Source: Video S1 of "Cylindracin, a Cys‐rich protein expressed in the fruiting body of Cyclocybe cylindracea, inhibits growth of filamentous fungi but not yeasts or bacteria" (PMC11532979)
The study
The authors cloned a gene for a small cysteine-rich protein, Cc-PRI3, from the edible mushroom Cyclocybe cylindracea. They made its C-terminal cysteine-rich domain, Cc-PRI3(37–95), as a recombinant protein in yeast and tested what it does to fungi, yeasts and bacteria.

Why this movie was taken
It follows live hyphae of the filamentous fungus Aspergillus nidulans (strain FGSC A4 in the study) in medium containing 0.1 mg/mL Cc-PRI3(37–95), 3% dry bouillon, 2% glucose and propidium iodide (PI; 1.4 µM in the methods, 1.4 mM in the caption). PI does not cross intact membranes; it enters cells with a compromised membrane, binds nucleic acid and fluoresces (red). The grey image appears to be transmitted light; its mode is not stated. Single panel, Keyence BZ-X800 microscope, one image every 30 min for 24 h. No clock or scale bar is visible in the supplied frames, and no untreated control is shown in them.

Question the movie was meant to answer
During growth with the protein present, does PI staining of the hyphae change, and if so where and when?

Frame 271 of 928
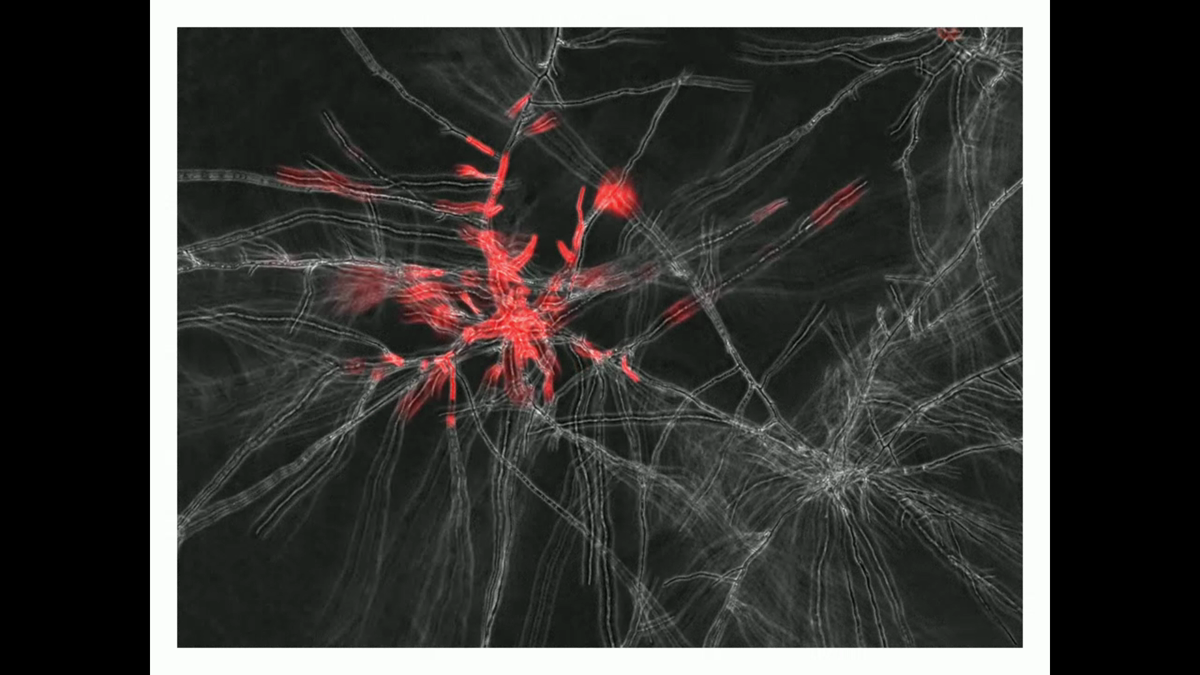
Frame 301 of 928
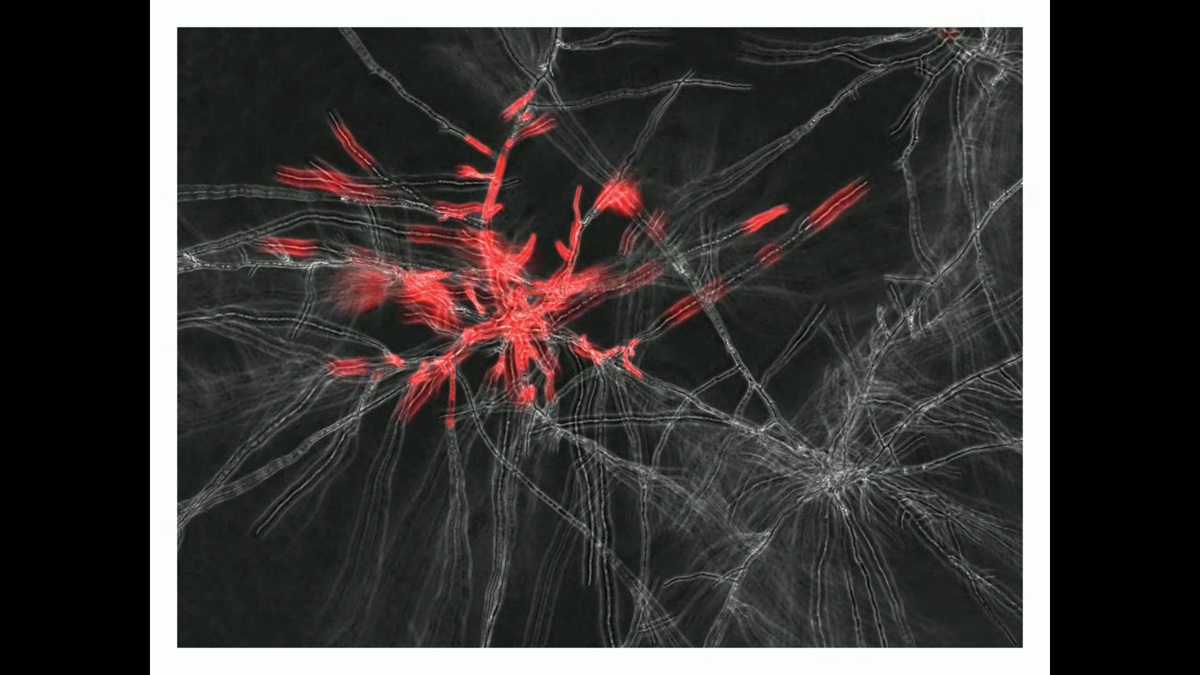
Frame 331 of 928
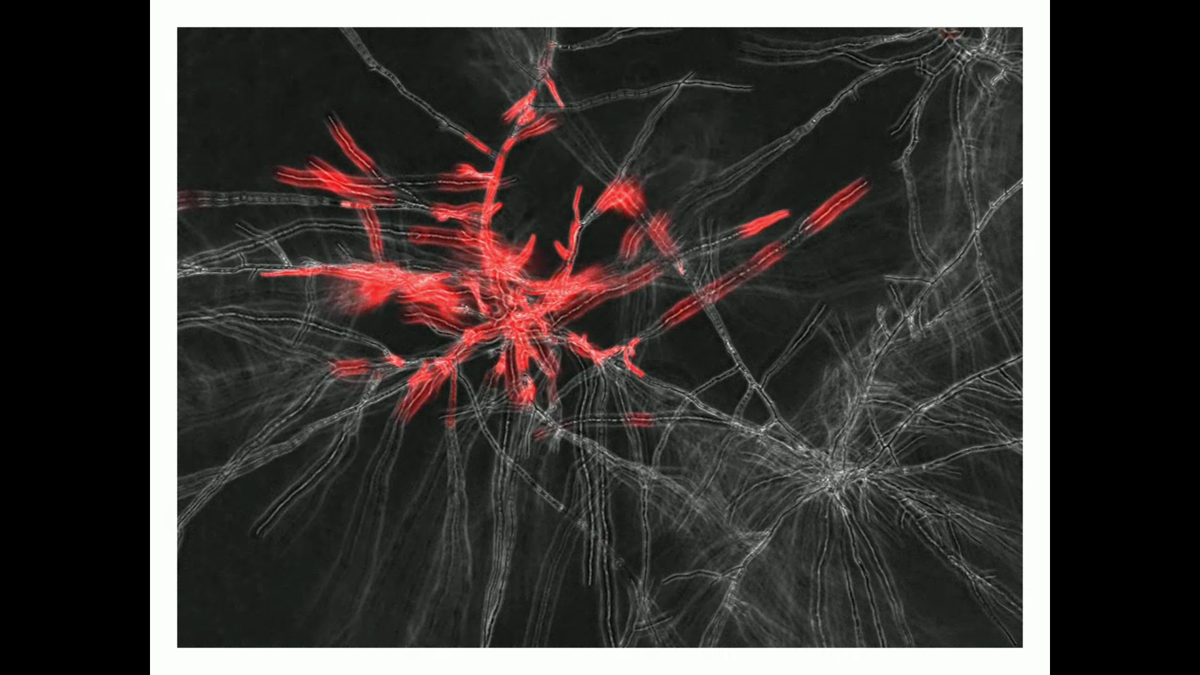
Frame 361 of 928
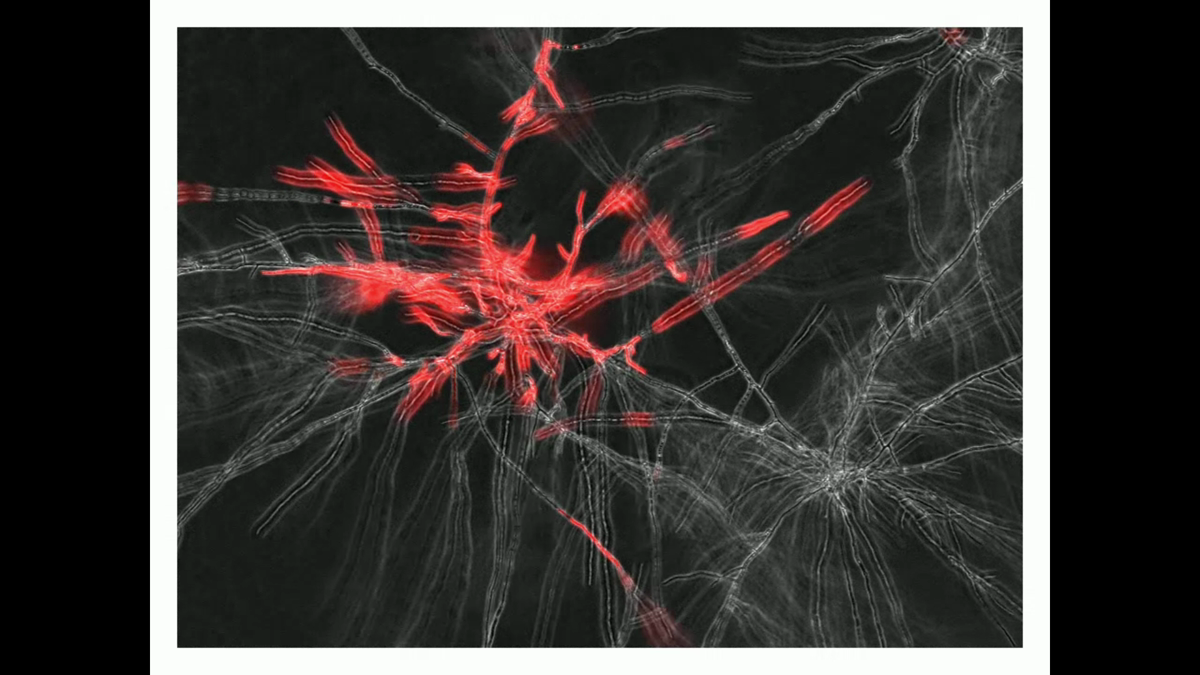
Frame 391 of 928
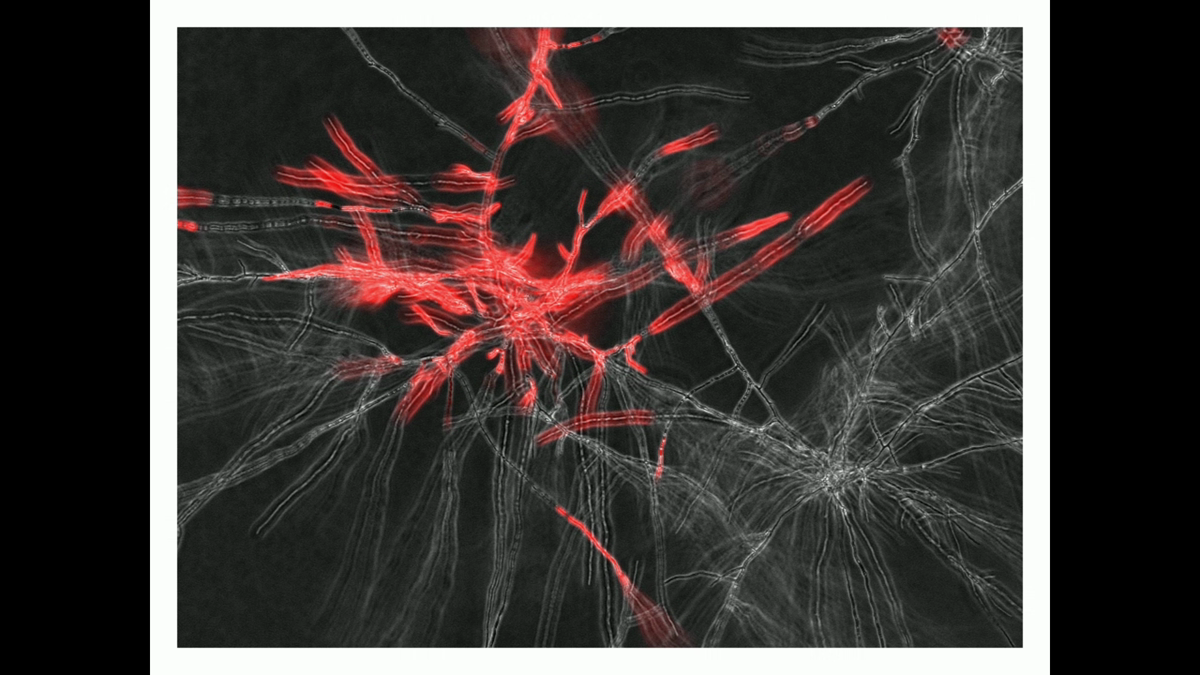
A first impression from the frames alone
Two kinds of change precede PI entry: abrupt darkening of the lumen, and long-lasting beading. Seen: some compartments turn very dark inside with a few granules and become PI-positive within about one or two images. Examples are the long open-medium hypha at frames 271-301 and the far stretch below the core at 331-361. Others become beaded and remain PI-negative for many images, as on the upper outer hypha, beaded by about frame 301-451 but first stained in this stretch near 691. Established: transmitted-light contrast depends on refractive index, so solute or cytoplasm loss, vacuolation and condensation can all change it. Inference: there may be a fast route with early loss of small solutes or turgor, and a slower route of vacuolation or cytoplasmic reorganisation that only later ends in rupture. The protein could therefore act before membranes become permeable to PI. Refocusing could mimic either change.

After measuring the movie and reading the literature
Some fungal threads bead before dye entry
In one movie of mould exposed to a mushroom protein, three of five threads followed closely first looked beaded, then had their contents broken into separate bright globules, and about half an hour to an hour later took up a dye that marks leaky membranes.

The first reader asked whether hyphae change inside before propidium iodide (PI) enters, and by two routes. Some do change. But the tests that would prove the wider claim are missing: there is no untreated movie, no z-stack and no vacuole or turgor marker. And several measurements set limits: 23 of 40 sites looked normal one image before staining, tile averages show no mean darkening, and outside the hyphae I had studied the association is borderline (6/23 vs 2/34, p=0.051).

The file has 31 real images, 30 min apart by the methods, with negligible drift. I followed five hyphae. In three, the order was beads, then globules, then PI. On the upper outer hypha one stretch is beaded for about nine hours and stains at image 26; the next stretch drops from 66 to 46 grey levels at image 26 with no visible red, and stains at images 27-28. The long hypha below the core does this twice, in two parts at different times. In its far part the outline nearly vanishes between globules while crossing hyphae stay sharp, which argues against refocusing. In its near part the globules brighten and the gaps hardly darken, so 'darkening' is not the right word there. The upper trunk hypha shows rings and globules one image before red. Two hyphae differ: the right one goes from smooth to dark and dashed in one step, with red 1-2 h later; the upper left one beads for about six hours and stains without a globule stage.

Overall, 17 of 40 sites were beaded or globular before PI against 4 of 40 controls (p=0.002), scored by someone who had already seen the movie. None of the four beaded controls was later seen to stain.

For three hyphae, then, the 'fast' and 'slow' changes are steps of one sequence. The mechanism is untested. Vacuoles, turgor loss and cause by the protein are inference. The globule stage could itself be rupture with faint PI: one globule segment already had weak red.

The paper reports only a lag and a mosaic of PI and CFDA; its Fig. 6F shows dotted CFDA signal without comment. The nearest paper I opened, on AmBisome in Aspergillus fumigatus, describes presumed vacuolation before lysis; PAF26 is similar. What remains new is small: this order, in 3 of 5 hyphae, with this protein.

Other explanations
(1) The dark/globule stage is already the rupture, with PI too weak to show (about 30%). For: R 13.9 already in one globule segment at im20; faint pink in the far stretch at im11; red display seems clipped at zero. Against: other stretches at R -0.5 for one or two images. This mainly competes with 'before membranes become permeable'; it does not remove the bead stage.
(2) Two separate routes as first proposed (about 15%). For: the right hypha shows no beading before it darkens; the upper left one beads without a globule stage. Against: 3 of 5 hyphae pass through both.
(3) Refocusing or movement (about 5% for the named cases; likely larger for tile statistics). Against: crossing hyphae stay sharp at im10-11 and discrete rings/globules appear within single stretches. Local sharpness was uninformative near the thin hypha after im23.
(4) Ordinary vacuolation from age, crowding or starvation, and (5) light or PI toxicity: neither can be excluded for the cause, since no untreated time-lapse exists; 4/40 control sites were also scored beaded.

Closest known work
Nearest opened: PMC12884456 (passages), A. fumigatus under AmBisome: presumed vacuolation peaking about 45 min, then maintained (11/24), vacuole lysis (8/24) or hyphal lysis (5/24). Same: internal structures of changed refractive index precede lysis after a variable delay, vacuole identity unproven. Differs: a polyene drug, cytosolic fluorescence rather than PI.
PMC3549957 (passages), PAF26 peptide: uptake into vacuoles that expand in A. fumigatus, then nuclear breakdown and death. Differs: hexapeptide, conidia/germlings, about an hour.
PMC6078979 (passages): azole death of A. fumigatus compartments by time-lapse; wall patches, then membrane rupture.
PMC7345704 (passages): olorofim enlarges vacuoles and over time leads to lysis.
PMC3271119: opened, no matching passage. Abstract openings only: PMC3076432, PMC3968744, PMC3197501, PMC8809332.
What is left as new: only the per-stretch order beads -> globules -> PI in A. nidulans with Cc-PRI3(37-95), seen in 3 of 5 hyphae of one movie.

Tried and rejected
Fixed boxes missed thin or moving hyphae. Tile mean before PI: null. Very-dark-pixel test: 5 of 30 new-dark tiles stained within two images vs 4.0% background at the loosest cut, then only 1 and 0 tiles at stricter cuts, too few to use. Automatic tracking lost the hypha below the core from im24, so hand-set lines were used. Re-testing the blind score without the studied hyphae weakened it to 6/23 vs 2/34, p=0.051; on the studied hyphae alone 11/17 vs 2/6, p=0.34. Of the 36 normal-looking controls, 7 tiles later stained; none of the four beaded control tiles did, by the fixed-tile measure, which goes against beading as a sure forerunner. Tip retraction at the upper trunk hypha (x about 552, 547, 533 at im17, 18, 19; read by eye) was not tracked elsewhere, so turgor loss is only an idea. First version counted two parts of the hypha below the core as two hyphae; corrected here.

